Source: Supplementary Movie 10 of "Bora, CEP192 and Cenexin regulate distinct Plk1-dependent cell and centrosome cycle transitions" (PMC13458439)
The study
The authors deplete Plk1 activators (Bora, Cep192, Cenexin) and other regulators by siRNA in human hTERT-RPE1 cells, and measure what happens to Plk1 activity, cell-cycle phases and centrosomes.

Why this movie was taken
It belongs to a set timing S and G2 phase in live cells. These cells were treated with siRNA against Cyclin A2, a known cell-cycle regulator used as a reference condition; this movie is the G2 one. The cells carry endogenously tagged mRuby-PCNA. In the authors' scoring, nuclear PCNA is diffuse and low in G1, punctate in S, more uniform and brighter in G2, and diffuse or excluded from condensed chromosomes in mitosis. SiR-tubulin (microtubules) and SPY505-DNA (DNA) were also added. No colour key is given; red nuclear signal is probably mRuby-PCNA, while the green and blue/magenta assignments are unsure. Single panel, one frame every 10 min, clock in h:min from 00:00 to 29:20. Scale bar 5 µm.

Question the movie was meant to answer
How long do cells treated with Cyclin A2 siRNA spend in G2, and do they enter mitosis during the recording?

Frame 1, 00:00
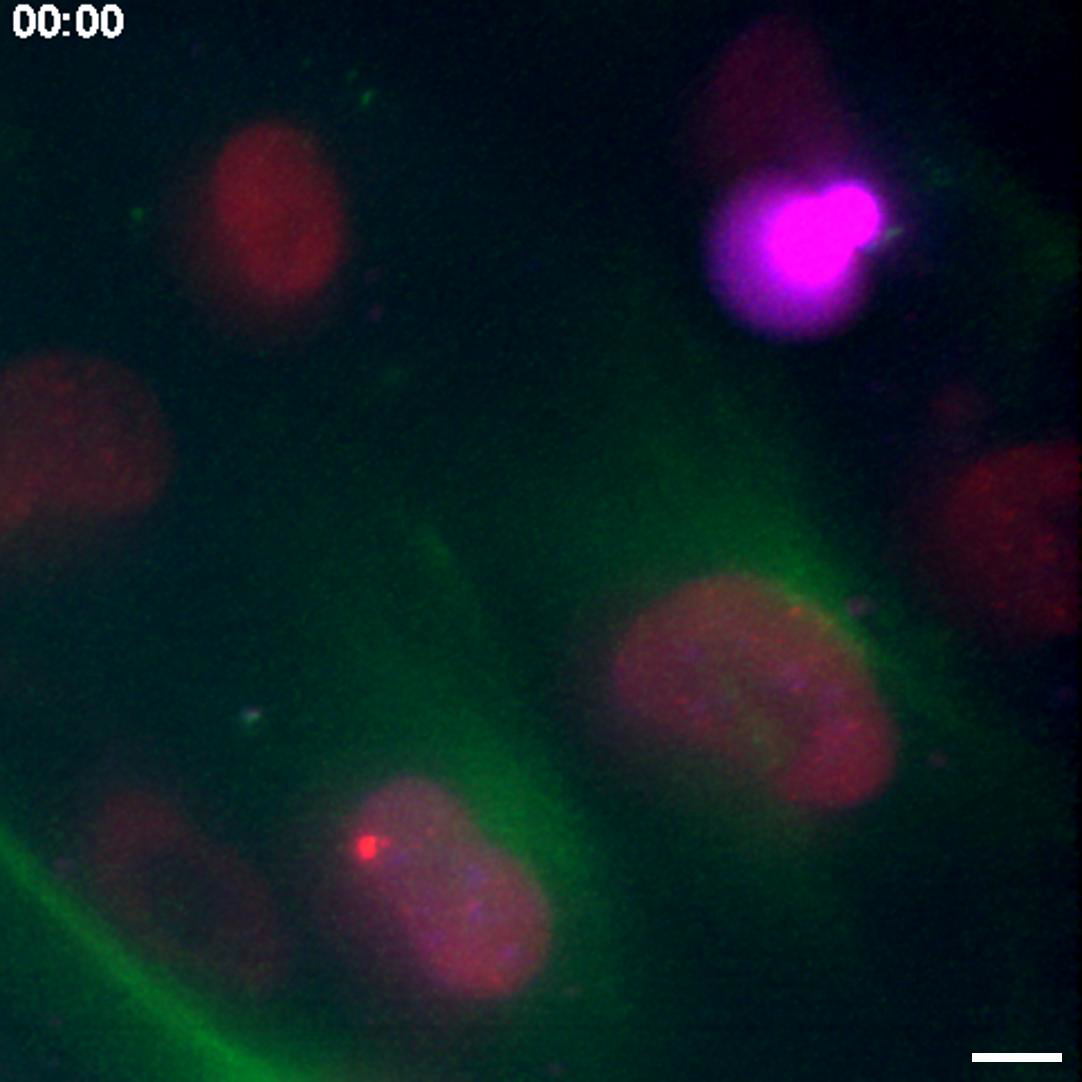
These are cultured human RPE1 epithelial cells, whose endogenous PCNA carries mRuby. PCNA is the sliding clamp that holds DNA polymerases on the template. It gathers into foci where DNA is being copied and spreads through the nucleoplasm once replication ends, so the loss of foci marks the start of G2. From other work, Cyclin A2 with CDK2 or CDK1 supports S phase and then helps trigger mitosis, partly by phosphorylating Bora so that Aurora A can activate Plk1. The movie asks how long G2 lasts when Cyclin A2 is depleted, and whether cells still divide.

At the start the cells with clear nuclei are in interphase: their nuclei are intact, with no condensed chromosomes or spindle. The lower central nucleus still holds one intense PCNA focus in an otherwise mostly even pool, which suggests late S, with a last late-replicating heterochromatin domain being copied. Its larger, indented neighbour has nearly uniform PCNA with a few faint specks, so it is probably at the end of S or in G2. The smoother nuclei cannot be staged from one frame. A diffuse cytoplasmic signal, probably microtubules, concentrates beside both central nuclei, as in an interphase array. The compact, saturated body nearby is probably a dying cell with condensed DNA, although a rounded mitotic cell is not excluded.

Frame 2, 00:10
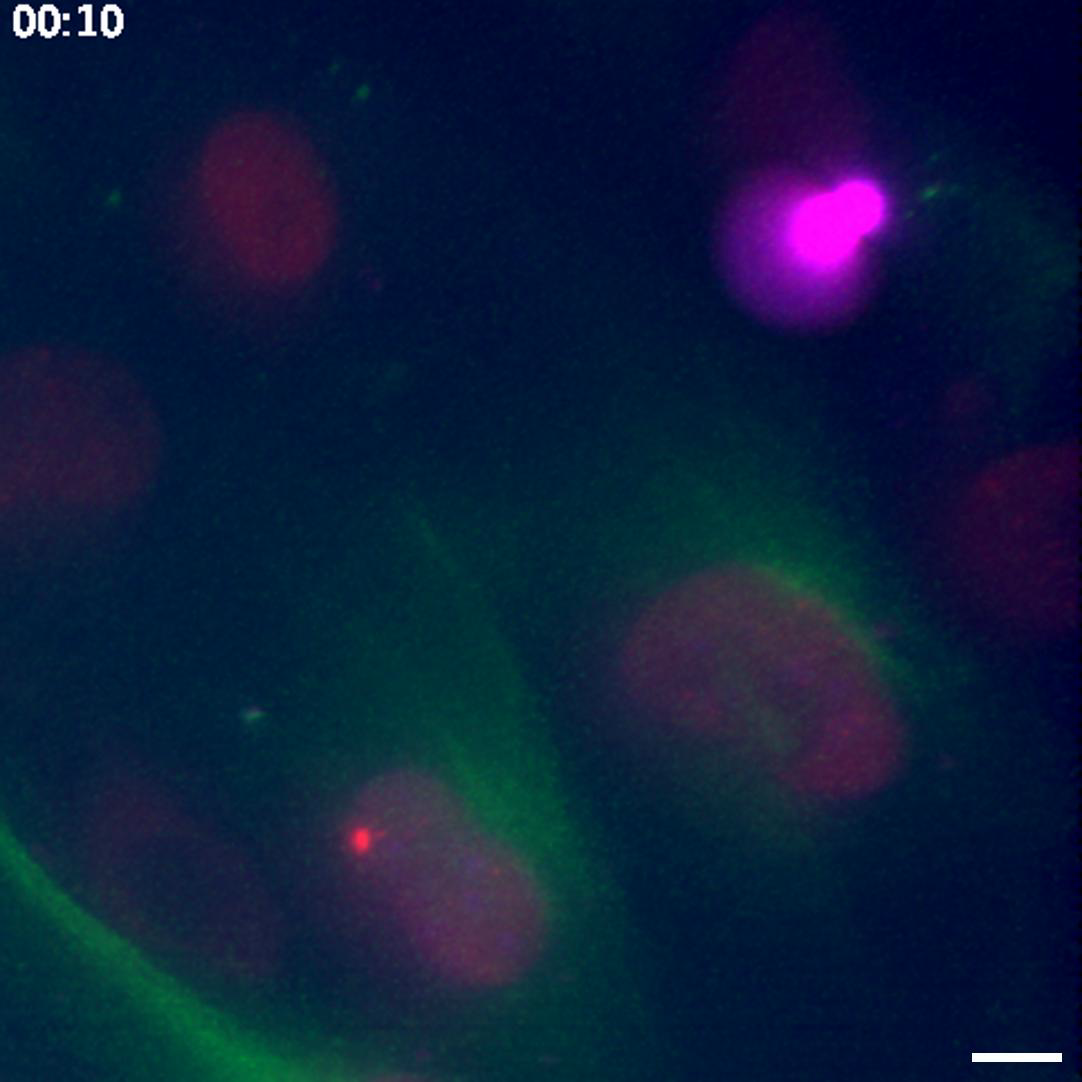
The cells stay in interphase over these ten minutes, and none starts to condense chromosomes or build a spindle. In the lower central nucleus, PCNA is still concentrated in the same single focus near one end, so the last domain is probably still being copied and this cell's G2 clock has not started. That persistence fits a replication site, since other work finds that late foci typically last tens of minutes. PCNA dims by roughly a quarter to a third in both central nuclei and visibly in the others, so the fall reflects imaging rather than PCNA loss, and it gives no sign that the focus itself is shrinking yet.

In the indented neighbour, the faint PCNA specks do not fade away with this dimming: they still stand out from the even pool at least as well as before. Small replication sites, or repair patches, therefore probably remain active, and this cell has not clearly entered G2. Microtubules remain concentrated beside both nuclei. The compact, lobed body neither divides nor spreads, which leaves a dying cell the likelier reading.

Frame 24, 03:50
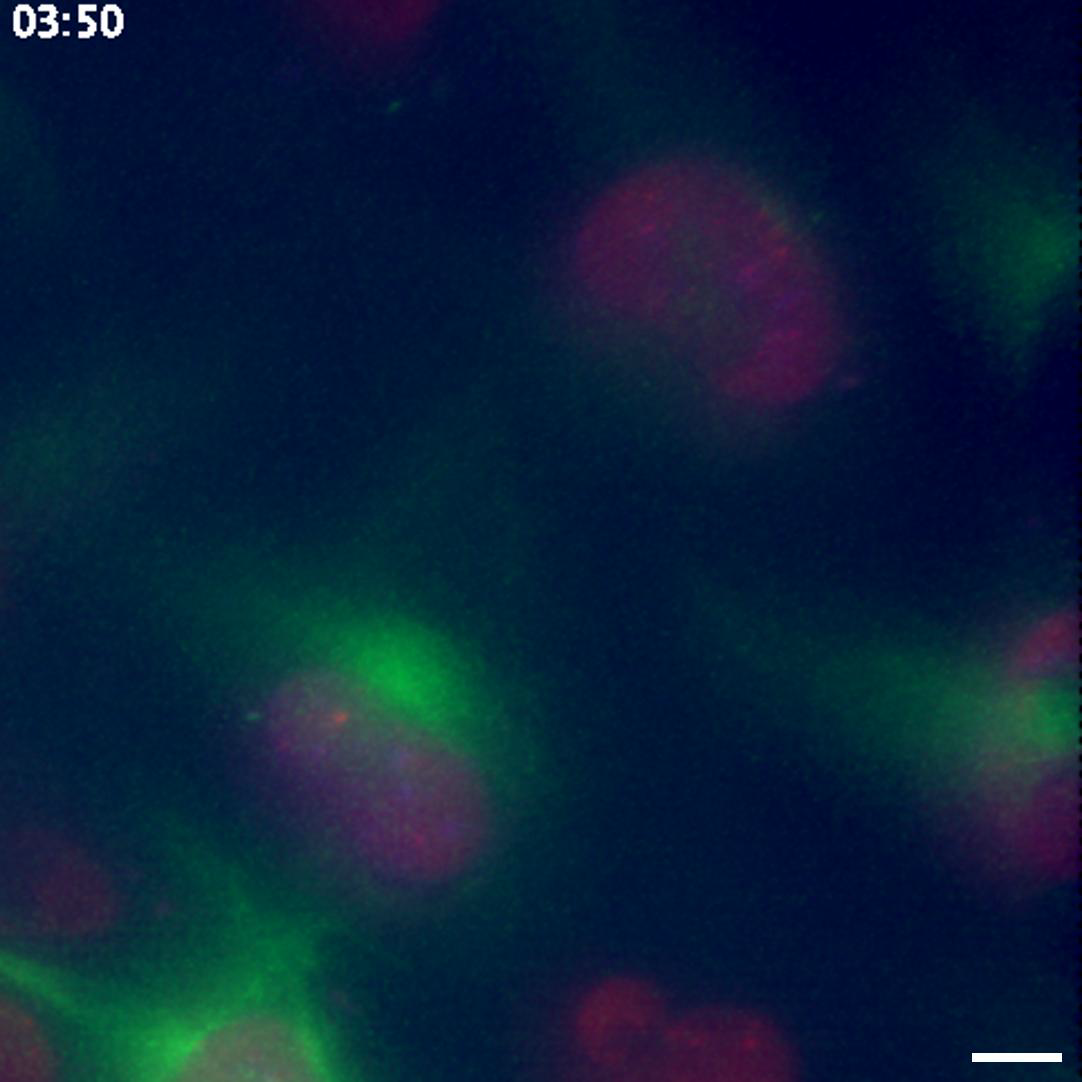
The lower central cell is finishing its replication domain by domain and moving toward G2. Its intense PCNA focus shrinks and breaks into small specks, losing about two thirds of its contrast by 02:00, as expected when the last forks finish and clamps are unloaded. A second focus near the nuclear waist then strengthens from about 02:00 and is brightest near 03:30, still present at 03:50, so another late domain is probably being copied and G2 has not clearly begun.

The indented neighbour migrates away with about a dozen fine PCNA specks that do not decline. It has gone over 3.5 hours without condensing chromosomes, but persistent specks fit slow late S phase or repair at least as well as a long G2, and its G2 start was not seen.

Microtubules gather into a dense patch beside the lower nucleus, probably around its centrosome. Other cells brighten too, so SiR-tubulin loading may contribute; no spindle forms. The compact body stays condensed for more than three hours, then leaves undivided, favouring death over normal mitosis.

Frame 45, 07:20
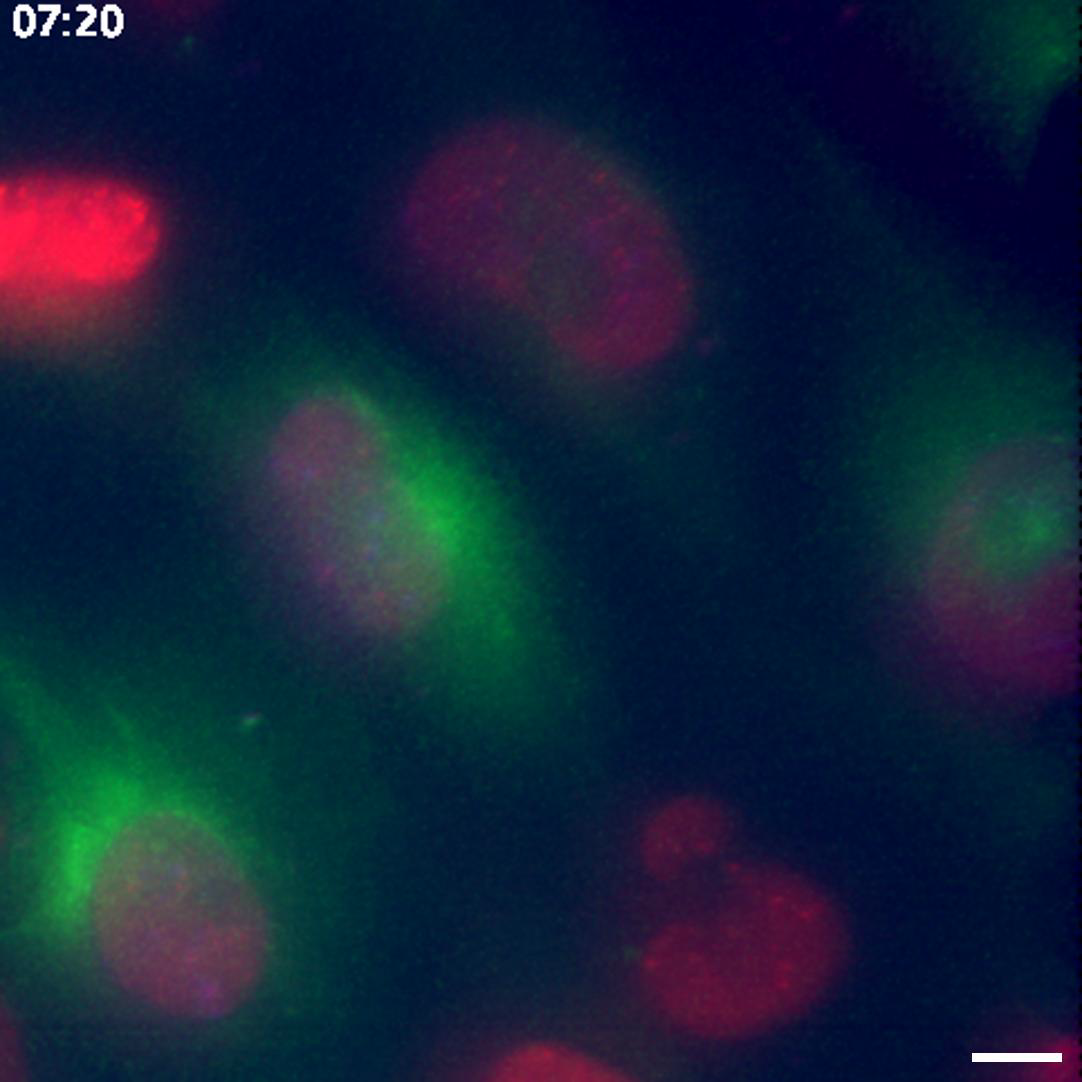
The central cell completes its visible replication and is still in interphase, with an intact nucleus and no spindle. Its second PCNA focus, bright again at 04:40, is gone by about 05:10, and only faint specks follow, so large-scale copying appears over. By the study's foci criterion G2 starts about then and has lasted some 2 h 10 min. That is not yet a delay: in the paper's control G2 movie, a cell builds its spindle about four hours after losing its last foci. Its microtubules spread from a compact patch into a band along the nucleus, probably as it migrates.

The indented neighbour has now gone over seven hours without condensing chromosomes, and it still holds a dozen or more fine PCNA specks, so slow late S phase is likelier than a prolonged G2. In other work, Cyclin A2-depleted cells lose PCNA foci gradually instead of sharply, and their Plk1 activity stays low (PMC7812317).

A lobed nucleus nearby has several PCNA specks, possibly replication or repair sites, and its small satellite lobe also contains PCNA. The much brighter, mottled nucleus that arrives from 05:40 cannot be staged by brightness, because its signal is saturated.

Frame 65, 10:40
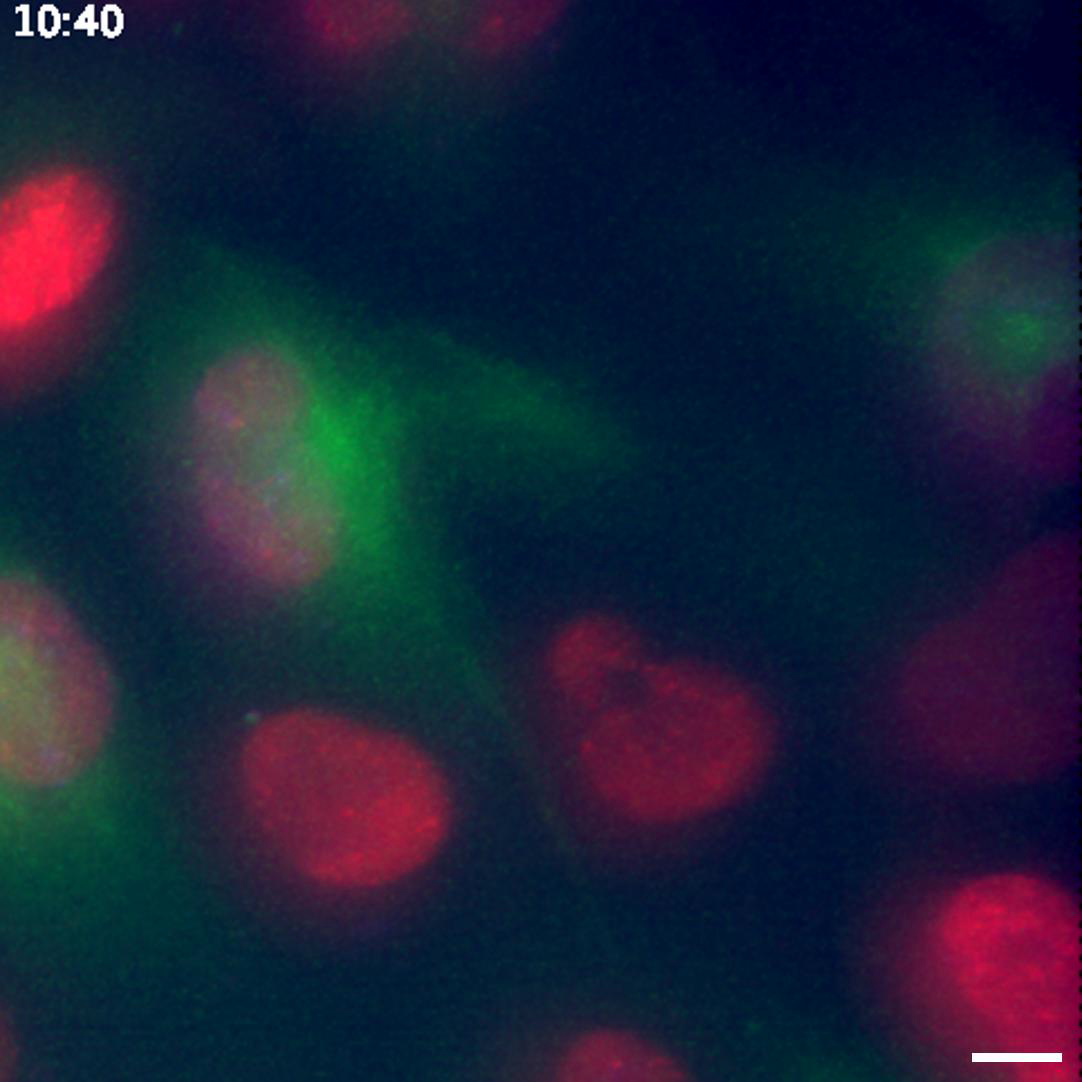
The central cell stays in interphase, so a case for a delayed G2 begins to form. The cell with the microtubule band, which is the one that lost its strong foci, keeps an intact nucleus and nearly even PCNA. Counted from the loss of its last clear focus at about 05:10, its G2 is now 5 h 30 min, already longer than the roughly four hours of the single cell in the paper's control G2 movie. Weak CDK activation after Cyclin A2 loss is plausible, though one cell cannot show it. A small speck at 09:30 to 10:10 is more like repair or residual replication than renewed S phase.

This cell keeps migrating: its microtubules form a long tapered process, and by 10:40 a second extends sideways, probably as it repolarizes. Mitotic rounding would dismantle this array.

The lobed nucleus keeps several PCNA specks, though they stand out less, so its replication is not clearly complete. The brightest nucleus turns from granular to smoother, which could mark S phase ending, but saturation and focus limit that reading. The two lobes leaving the field belong to the indented neighbour's single nucleus, not to daughter cells, and it still carried fine PCNA specks at 09:20.

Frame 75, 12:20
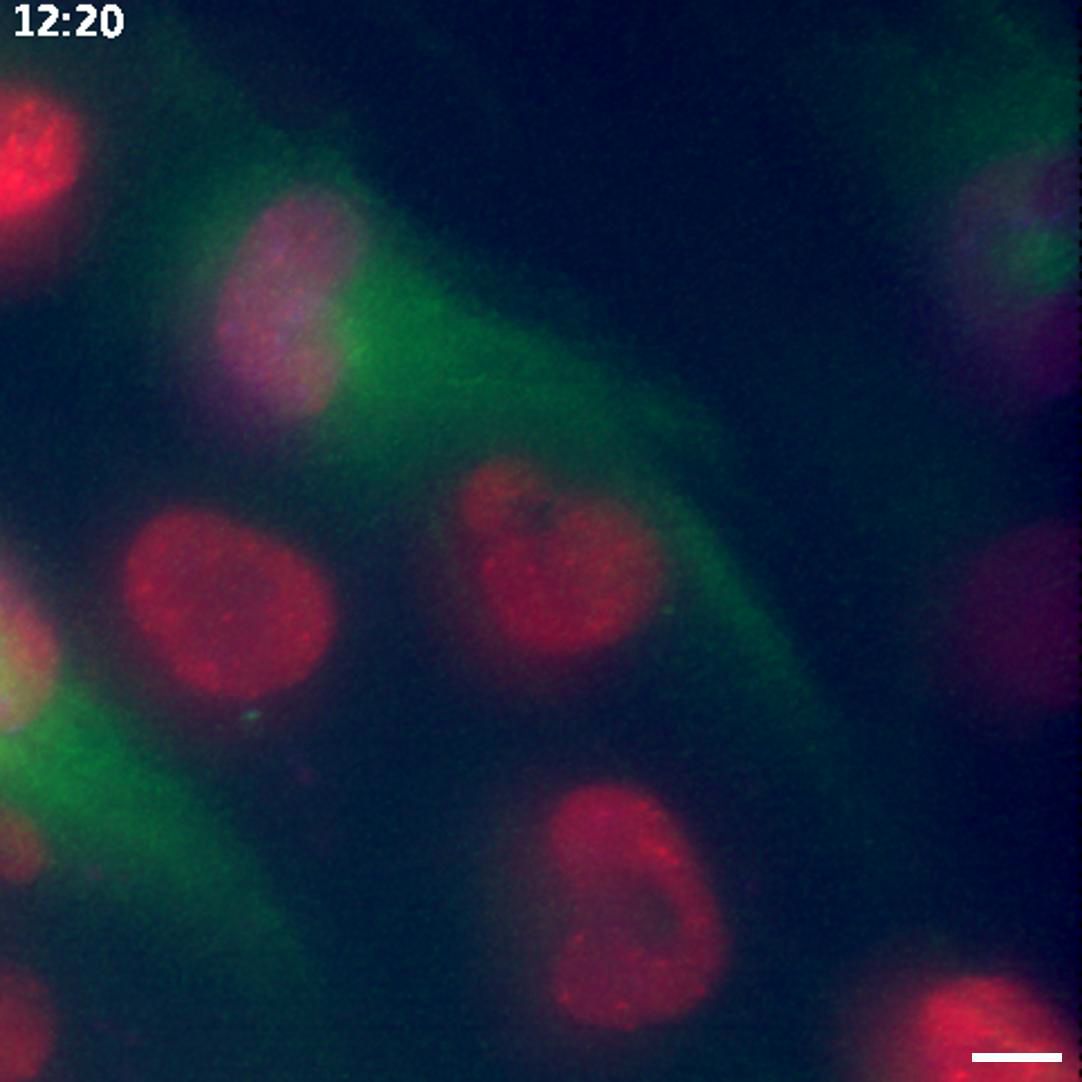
The central cell is still in interphase, and it has completed the repolarization that began at 10:40. Its microtubules leave the old tapered process, which thins to a strand by 11:30 and is lost soon after. The side process meanwhile broadens and extends past the lobed neighbour. The array fans out from the nuclear indentation, probably where the centrosome sits. Migration machinery is therefore still active, with no rounding, condensation or spindle. Counted from the loss of its last clear focus at about 05:10, its G2 is now 7 h 10 min. That strengthens the case for weak CDK activation, although a checkpoint arrest is also possible.

A kidney-shaped nucleus arriving from below has several bright PCNA specks near its edge, suggesting mid-to-late S phase. The lobed nucleus keeps its satellite and a few faint specks, so its replication may not be finished. The saturated nucleus beside the central cell looks mottled, so brightness alone cannot put it in G2.

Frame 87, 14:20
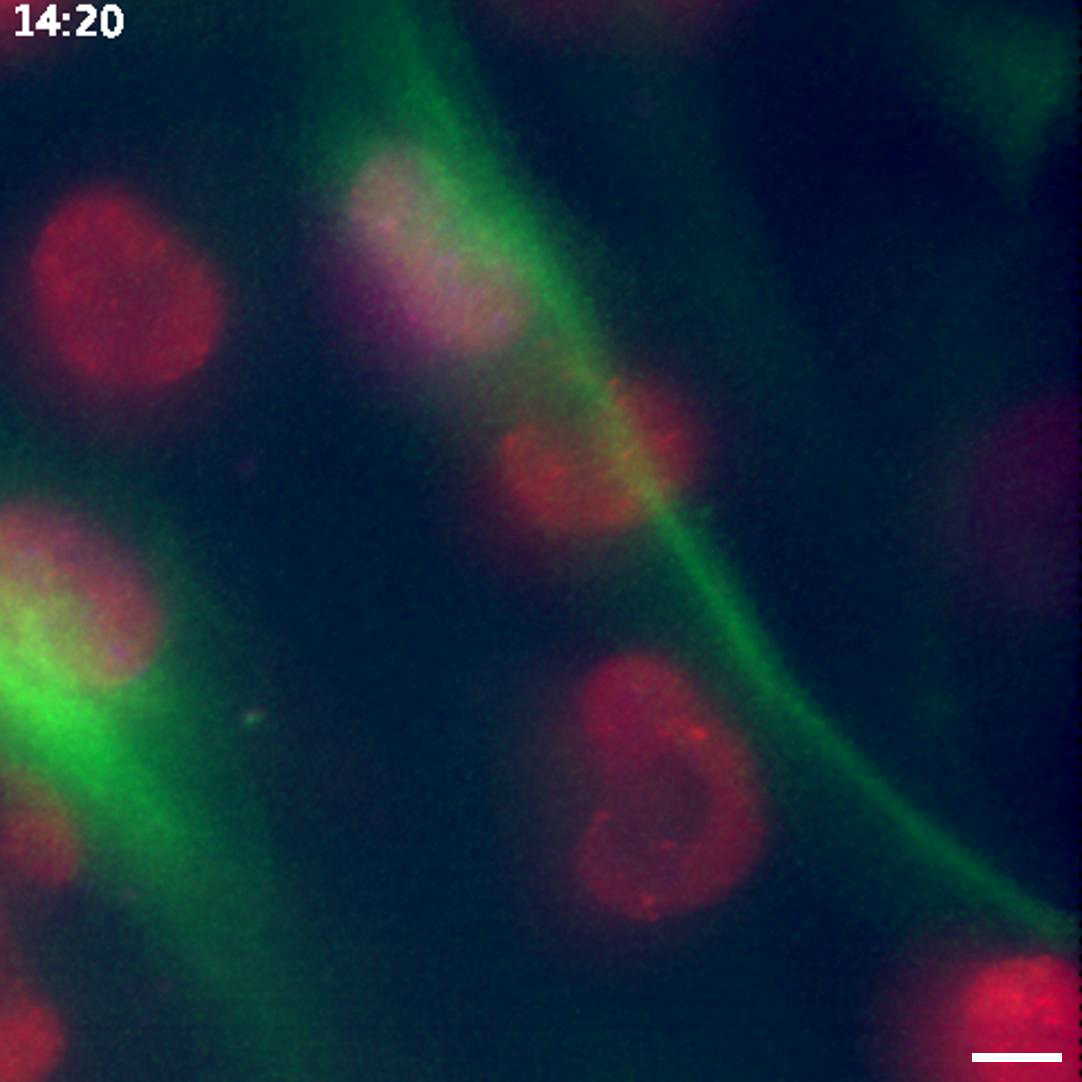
The central cell stays in interphase and becomes strongly bipolar. Its fan of microtubules gathers into a tight cable that runs along the nucleus, far past its neighbours and out beyond the opposite end, while the nucleus turns to lie along it. Microtubule bundling and pulling forces probably drive this elongation, the opposite of mitotic rounding. Counted from the loss of its last clear focus at about 05:10, its G2 is now 9 h 10 min. That fits weak CDK activation, but a checkpoint arrest or exit from G2 without mitosis is also possible.

The lobed nucleus moves under or over this cable and looks cleft along it by 14:20. The cable may be pressing on it, but overlap could look similar; no condensed chromosomes precede the cleft, so this is not division. The kidney-shaped nucleus keeps a few bright peripheral PCNA foci, supporting continuing late S phase. The rounder nucleus moving away keeps fine rim specks, so its replication may be unfinished too.

